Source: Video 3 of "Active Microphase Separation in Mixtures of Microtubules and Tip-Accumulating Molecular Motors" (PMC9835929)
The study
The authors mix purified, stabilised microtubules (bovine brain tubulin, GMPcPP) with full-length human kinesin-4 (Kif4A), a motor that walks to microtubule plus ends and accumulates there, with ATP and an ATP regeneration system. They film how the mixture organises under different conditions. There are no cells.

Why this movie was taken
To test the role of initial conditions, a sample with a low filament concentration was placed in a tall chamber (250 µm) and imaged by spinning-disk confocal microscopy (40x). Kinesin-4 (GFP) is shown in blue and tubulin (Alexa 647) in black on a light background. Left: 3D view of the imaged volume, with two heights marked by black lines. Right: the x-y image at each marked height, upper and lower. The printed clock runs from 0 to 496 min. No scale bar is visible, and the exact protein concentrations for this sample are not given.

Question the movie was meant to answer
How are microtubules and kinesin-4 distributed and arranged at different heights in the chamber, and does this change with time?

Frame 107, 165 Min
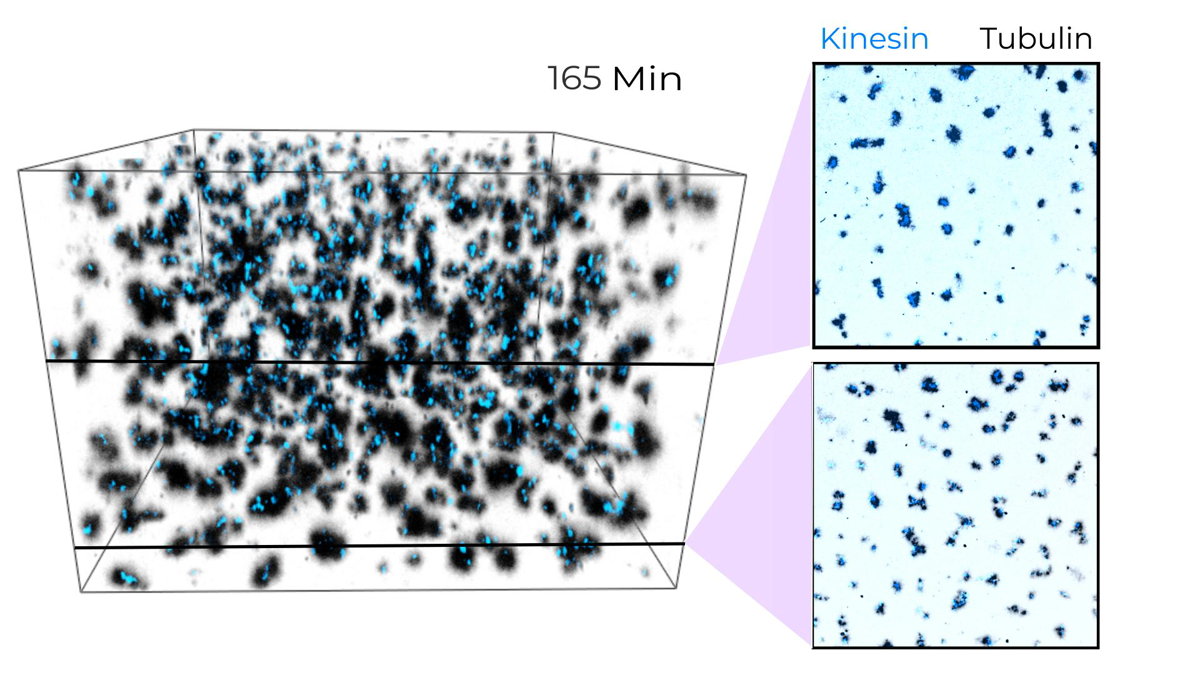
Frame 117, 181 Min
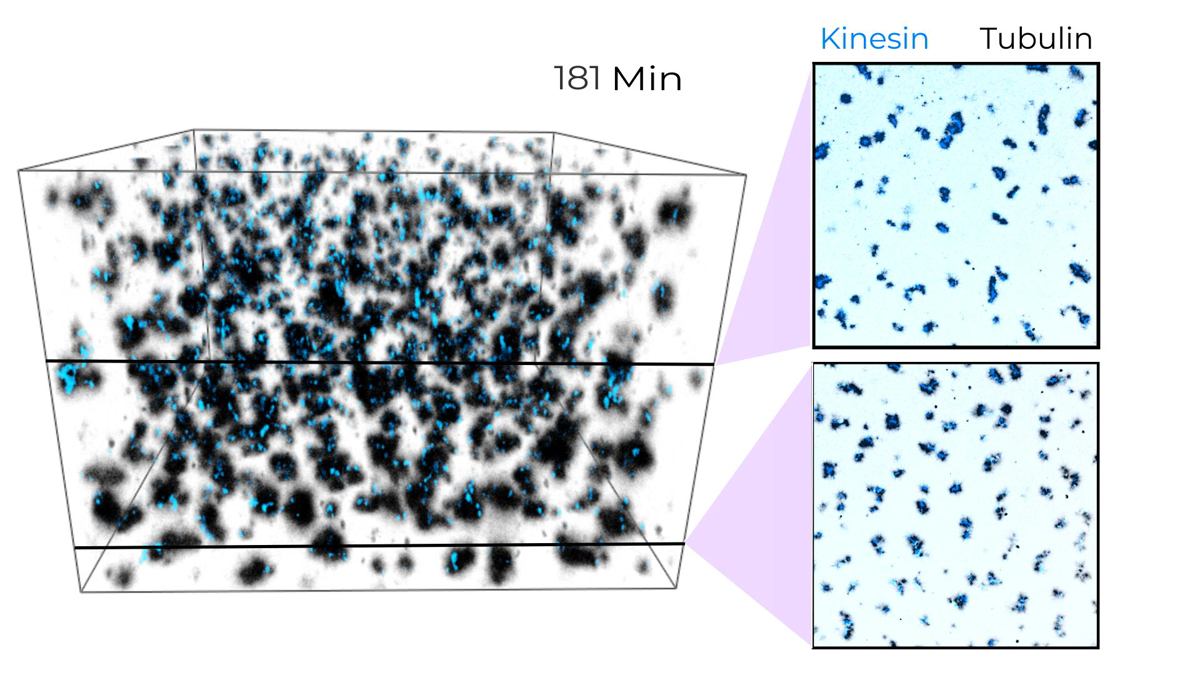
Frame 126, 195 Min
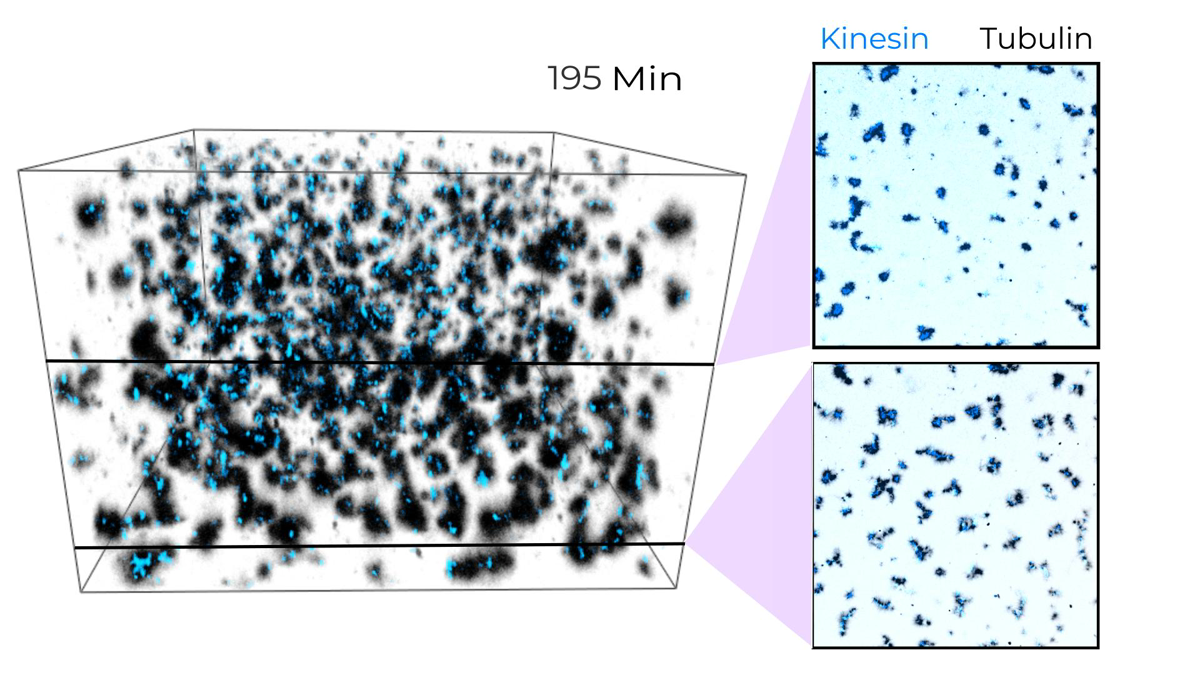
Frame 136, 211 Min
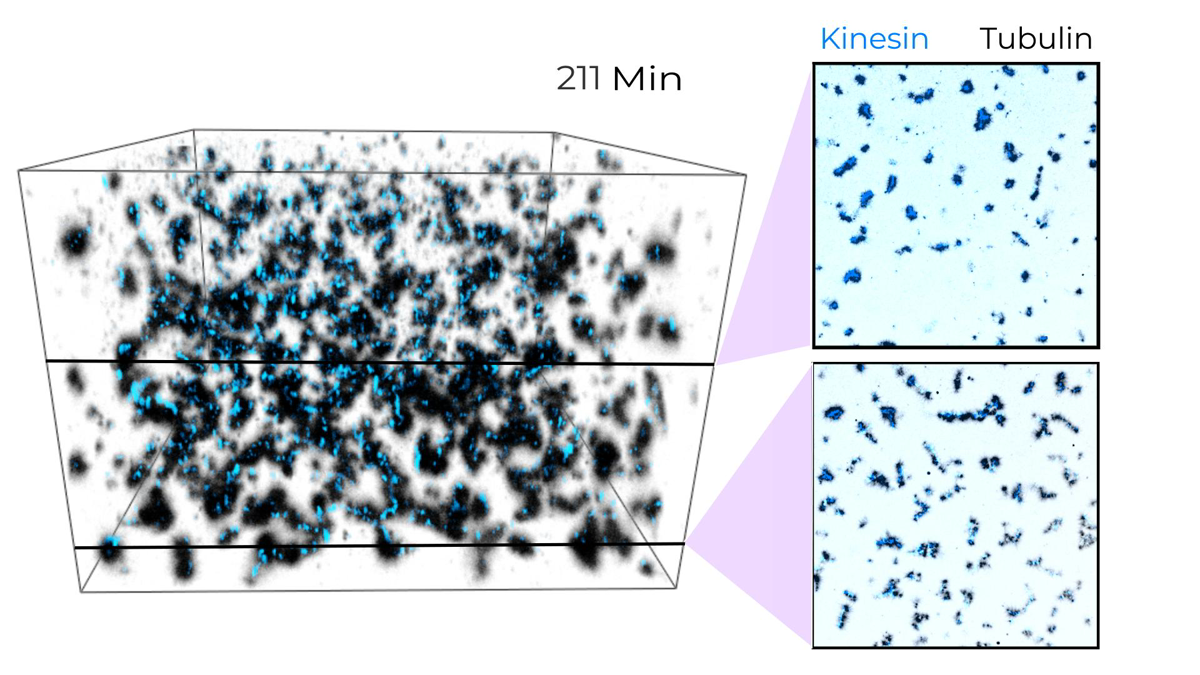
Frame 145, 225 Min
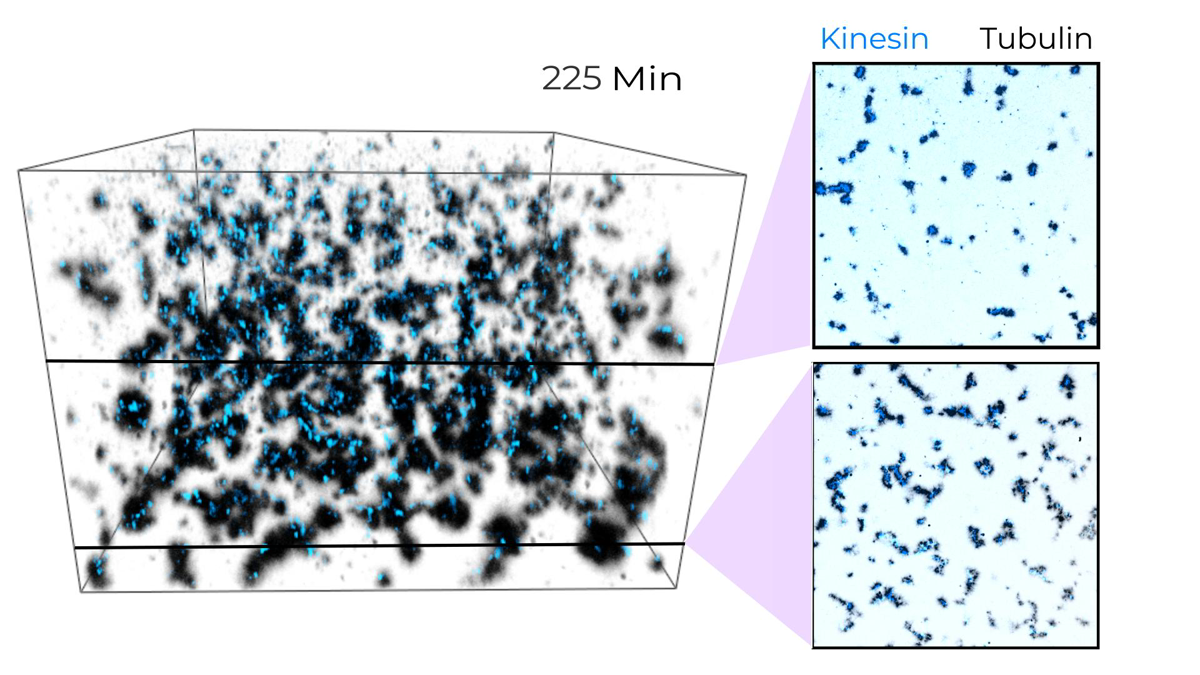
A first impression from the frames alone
Fused asters become worm-like, with a continuous kinesin line along the middle and tubulin on both sides. Seen: bars, hooks and branched chains carry kinesin along the axis flanked by tubulin. They lengthen (about 206-211 min) and branch (about 281 min) rather than relaxing to spheres. Known: kinesin-4 accumulates at plus ends, so a filament can act like a rod with one sticky tip. Inference: asters behave like spherical micelles that fuse into worm-like ones. The tubulin corona may hinder side contacts and leave ends or thin spots open to fusion, giving growth without rounding. Saturated kinesin signal could hide gaps between cores that only touch.

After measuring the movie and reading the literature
Merged asters make beaded worm-like chains
Star-shaped clusters of microtubules and motors join and part again as they settle, building up longer, branching chains of steady width as the authors already report, while the motor core looks patchy rather than one continuous line and joining shows no preference for chain ends.

When kinesin-4 gathers microtubule plus ends it builds asters: a motor core inside a coat of microtubules. The first reader saw these become worms in a tall, settling sample and proposed that they fuse like spherical micelles into worm-like ones, with the coat protecting their sides.

Two parts of that did not hold. First, the continuous kinesin line is not established. Across 155 chain observations, 126, 38 or 8 count as continuous depending on the threshold, and the kinesin is clumpier than a shuffled copy of itself; zooms show beads and gaps. The test is strict, since even the most continuous-looking bar in Video 1 passes in 1 of 7 frames, and black tubulin hides blue in this display, so separate cores are not proved either. Second, joining shows no preference for ends. Where the larger partner was already elongated, 23 of 64 apparent merges were end-on and 22 side-on; in Video 1, 7 and 10 of 30. These angles are crude at one image per about 4 min, but they give the coat-protection idea no support.

The elongation itself is real. Lower-plane composites lengthen about tenfold between frames 73 and 193 while width stays near 6 pixels, and branching rises. Early asters placed at random at the same coverage give chains less than half as long. One worm was followed forming from a row of asters at about 206-211 min, then thinning and partly splitting. Yet apparent splits are as common as merges, 101 to 89, so event counts do not show net growth by fusion.

Video 1, with better optics, confirms worms. Its largest bar lengthens its core from 20 to 67 pixels without rounding, starting as one core that became two-lobed. That is one case: 111 windows of unmerged asters show no net elongation, and 32 windows of long cores show no shortening. Merging plus rearrangement is the likeliest route, inferred rather than shown. A simple sticky-disc model also gives branched chains of steady width, though shorter, so these features are not specific to micelles.

The paper already reports the central parts: '1D wormlike chains', merging and rearrangement giving elongated worms with rising aspect ratio (Fig. 1), and the comparison with worm-like micelles. For this movie it reports a continuously rearranging network (Fig. 3), and its Fig. 2e shows punctate kinesin even in the bilayer. Searches found nothing closer. What remains is modest quantification.

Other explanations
1) Chains of touching, incompletely fused asters (about 50% as the main state in Video 3; overlaps with the best explanation). For: clumped kinesin; branching and steady width also come out of a sticky-disc model. Against: that model reached only 19-23 px where about 50 was observed, though it is 2D, equal-sized and lacks settling. 
2) The tubulin corona blocks sides so fusion is end-to-end, the reader's mechanism (about 10%). Test run: among merges with an elongated larger partner, the angle from its long axis was <30 degrees in 23/64, 30-60 in 19/64 and >60 in 22/64 in Video 3; 7/30, 13/30 and 10/30 in Video 1. No end-on preference, about a third in each bin. Centroid angles at this interval are crude, so a weak bias is not excluded. 
3) Overlap of settling asters only (about 10%): rejected as sole cause by a check. 
4) Self-elongation of single cores as main route (about 10%): one case, no net trend in 111 windows. 
5) Saturation or display making the line look continuous (about 35%, for that part only): threshold-dependent.

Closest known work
PMC9835929 (opened): same system, same worms, same micelle analogy; left as new are only the chain length, width, branch and contact-angle counts for Video 3. PMC10014072 (opened by keyword): aster profiles by motor and light-driven aster mergers; no worm-like asters in the passages returned. PMC6198040 (opened by keyword): KIF11/HSET asters and, at higher concentrations, interconnected contractile networks; polarity-sorted plus ends at aster centres; no worm-like chains in the passages returned. PMC4764591, PMC6037785, PMC9958361 (not opened; abstract openings only): dynein contraction, HSET asters, simulated asters versus nematics.

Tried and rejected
End-on fusion: tested, no preference (23/64 and 7/30). Random overlap as sole cause: rejected. Kinesin continuity: threshold-dependent, below its shuffled control, and strict even on the bar that looks continuous. Core width against length: no correlation (0.04-0.20). Self-elongation: one case, no net trend; dependence on starting aspect ratio looks like regression to the mean. Event counts as proof of growth by fusion: failed, splits are as common as merges. Duplicate frames found.

